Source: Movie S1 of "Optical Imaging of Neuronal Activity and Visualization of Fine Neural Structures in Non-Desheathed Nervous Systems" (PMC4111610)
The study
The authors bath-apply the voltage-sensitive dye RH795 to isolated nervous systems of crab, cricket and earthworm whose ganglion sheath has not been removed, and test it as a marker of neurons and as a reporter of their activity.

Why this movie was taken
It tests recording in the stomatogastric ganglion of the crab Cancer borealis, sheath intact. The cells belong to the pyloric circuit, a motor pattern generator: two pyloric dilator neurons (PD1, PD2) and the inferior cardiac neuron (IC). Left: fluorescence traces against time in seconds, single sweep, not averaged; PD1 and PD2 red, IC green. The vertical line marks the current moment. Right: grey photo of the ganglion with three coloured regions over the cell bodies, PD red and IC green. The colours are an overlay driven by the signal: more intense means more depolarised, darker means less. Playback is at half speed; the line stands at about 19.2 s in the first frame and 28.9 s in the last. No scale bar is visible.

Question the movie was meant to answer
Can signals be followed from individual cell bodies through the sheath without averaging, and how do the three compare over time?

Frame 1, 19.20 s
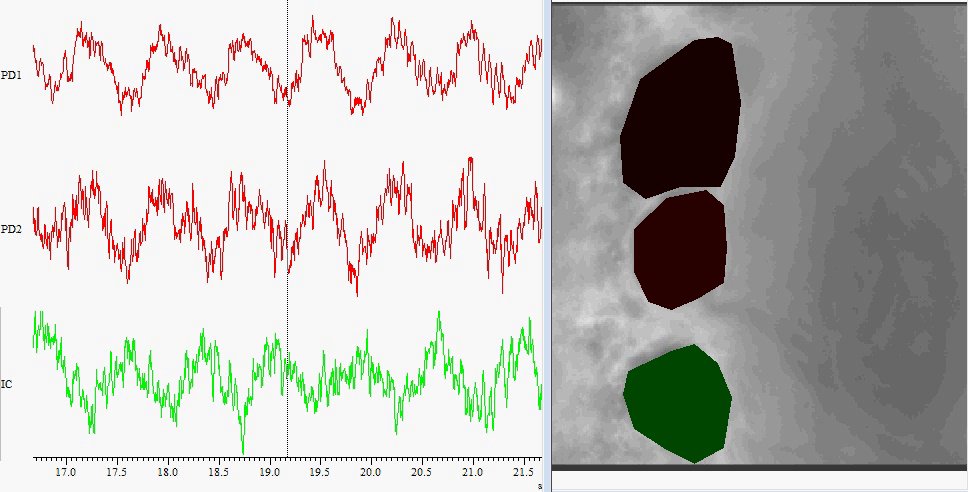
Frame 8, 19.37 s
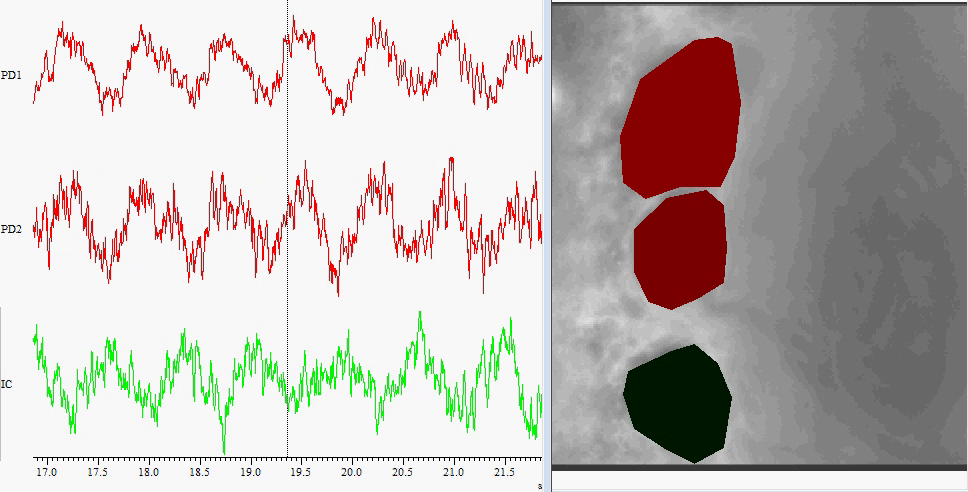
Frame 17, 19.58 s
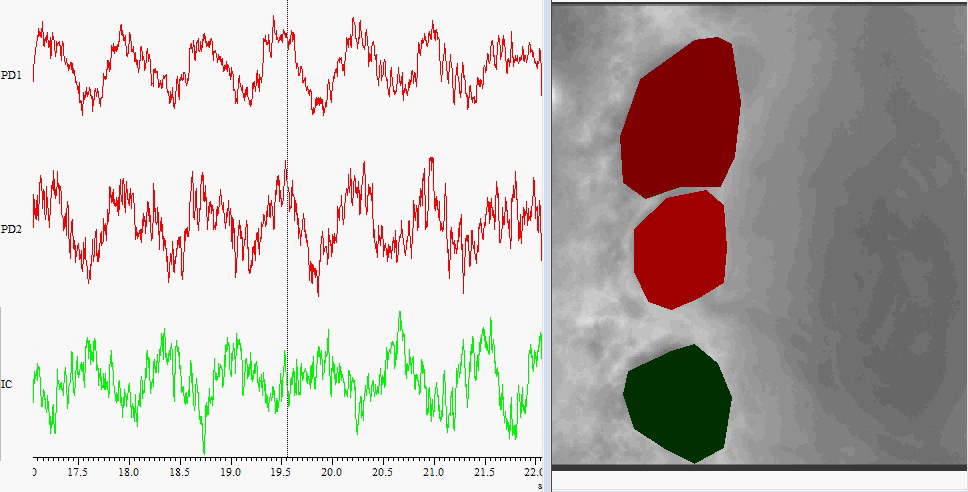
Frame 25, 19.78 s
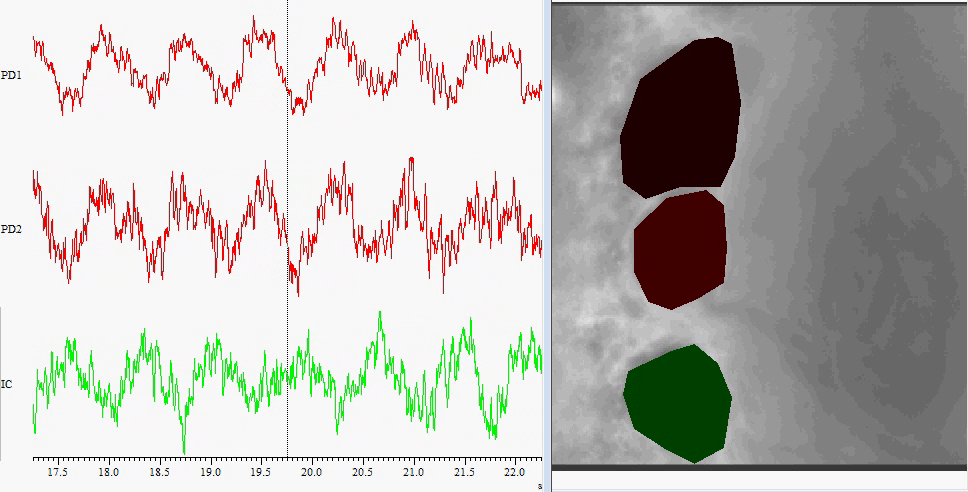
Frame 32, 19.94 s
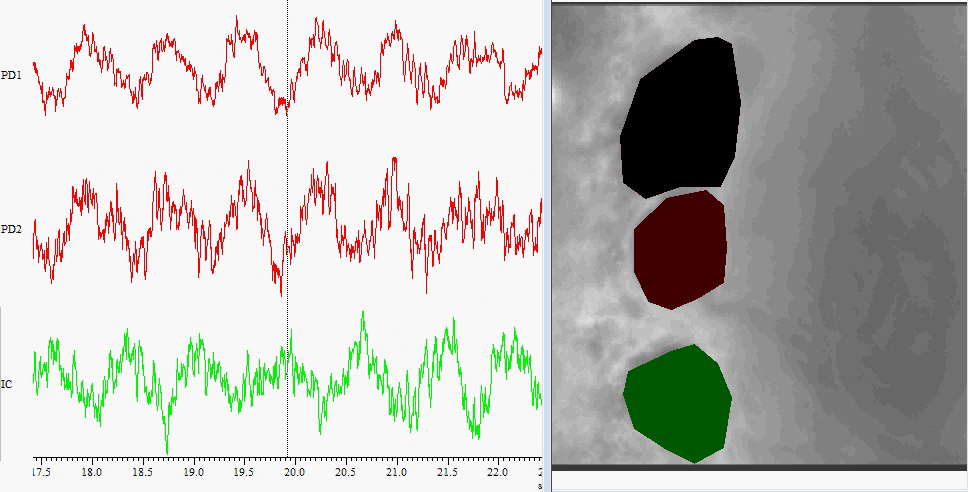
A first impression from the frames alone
A fluctuation common to all three neurons rides on the antiphase pyloric rhythm. Seen: near 23.9 s both PD regions are at their most intense while IC is still moderately depolarised rather than at its trough. Near 28.1 s PD1 and PD2 are at their floor and IC is low as well. Tall PD waves (24.0, 27.8 s) pair with shallow IC troughs and small ones (21.8, 22.6, 27.0 s) with deep troughs. Known: PD and AB inhibit IC, so stronger PD bursts should deepen IC troughs. Inference: a common term is added to all regions. It may be lamp noise, movement or scattered light, but it could also be out-of-focus voltage signal from neuropil, which holds processes of all the neurons. The earlier notes treat it as a nuisance and do not identify its source.

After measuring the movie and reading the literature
Shared wobble in three neuron signals, probably instrumental
In one recording, the dye signals of three crab neurons share a simultaneous wobble that makes tall PD waves coincide with shallow IC troughs; its source is untested, but it looks more like light or movement noise than nerve activity.

What cannot be tested comes first. Naming the source of a shared signal needs fluorescence from a cell-free area, a lamp trace, a dye-free run or intracellular records. The movie has none: its photograph is static. The cause below is therefore inferred, and the result concerns three cells in one 14.7 s recording.

In the pyloric circuit the two PD neurons fire together and IC is depolarised between their bursts. Because the PD/AB group inhibits IC, a taller PD wave should, if anything, go with a deeper IC trough. The first reader noticed the opposite, and the traces agree. PD1 peak and IC trough level fall on the same side of their medians in 16 of 19 cycles (rho +0.81). After the mean cycle is removed, the cells still move together in 19 of 19 cycles for PD1-IC and 18 of 19 for each other pair, with near-zero lag and far above cycle-shuffled data. The two stills cited are moments lasting only tens of milliseconds.

The term is broadband and shows no clear phase preference. That argues against voltage from pyloric neuropil, although a rhythm-locked part would be hidden by my subtraction. Scatter of PD light into IC should favour PD2, the nearer cell, but PD1 is coupled to IC at least as strongly. At 10-20 Hz PD1 and IC share a fluctuation that PD2 between them does not, in every third of the record. This speaks against a smooth glow, but also against lamp noise as the only source. A 29.5 Hz line at first suggested vibration; it does not exceed shifted data and I do not use it. At 0.8-2 Hz the PD1-IC residual is within chance. Shared light or movement noise remains the best reading, at about 75%.

Repetition is undecided. Movie S2 is a 33.7 s sweep played in a loop; on its unique stretch 3 of 4 GM-Int1 pairs exceed chance slightly at 0.5-1 Hz and 1 of 4 at 1-2.4 Hz. In Fig 5A, read by eye, PD1-IC pairs weakly and PD2-IC does not.

The paper passages read do not mention a shared fluctuation and report no consistent change outside neural structures, data not shown. Leech dye imaging already treats vibration and global noise by correction and subtraction. What remains is practical: in this recording, beat-by-beat PD/IC amplitude relations should not be taken as synaptic without a cell-free reference.

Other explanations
(1) Out-of-focus neuropil voltage, about 8%. For: neuropil lies beside the cells. Against: no clear phase preference of the measured term, most power above the pyloric frequency, PD2 left out at 10-20 Hz, and the authors' statement of no consistent change outside neural structures, data not shown. A rhythm-locked part would be removed by my template and is not excluded. (2) PD light scattered into the IC region, about 7%. It also predicts tall PD with shallow IC. Against: PD1-IC (0.52) is no weaker than the nearer pair PD2-IC (0.46), and PD1-IC given PD2 is still +0.39. Not excluded as a contributor. (3) Shared synaptic drive, or a real inverse amplitude relation, about 8%. Against: similar size at all phases and near-zero lag, and smooth intracellular PD slow waves (background knowledge, untested here). LP-timed IPSPs common to both PDs may add a little in the PD trough (10-20 Hz r 0.17-0.24). (4) Even harmonics or read-back error, about 2%: countered by template subtraction, cycle shuffle and stitch checks.

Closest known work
PMC5656430 (opened), leech voltage-dye imaging, is nearest: it reports vibration and motion artefacts larger than the dye signal, corrects motion, and subtracts brightness averaged outside the cell regions to remove global noise. Same kind of problem; different animal and dye, and it has the controls missing here. What is left as new is only the size of the shared term in this one crab recording and its effect on PD/IC amplitude pairing. PMC3790875 (opened), same lab, crab STG with RH795: removes thermal light-source drift; no cross-cell common term in the passages read. PMC5350244 (opened), crab PY neurons: noise modelled as additive per trace; no common term in the passages read. PMC3704323 (not opened, abstract): ICA against bleaching. PMC5823956 (not opened): neuropil contamination in calcium imaging.

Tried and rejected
Vibration line at 29.5 Hz as evidence of movement: dropped, not above shifted data. Band correlations alone: confounded by even harmonics, so template residuals and cycle shuffles were used. Cell-free fluorescence: photo static. S2 at full length: its traces repeat every 33.7 s (lag-337 px r>=0.997), so only the unique stretch was tested (replacing). No such loop in S1 (max r 0.26). Aligning Fig 5A with the movie by cycle heights: no consistent match. Fig 5A values were read by eye. Fig 5A (0.04%) and 5B (0.1%) scale bars imply different wave sizes, so no exact dF/F is claimed.

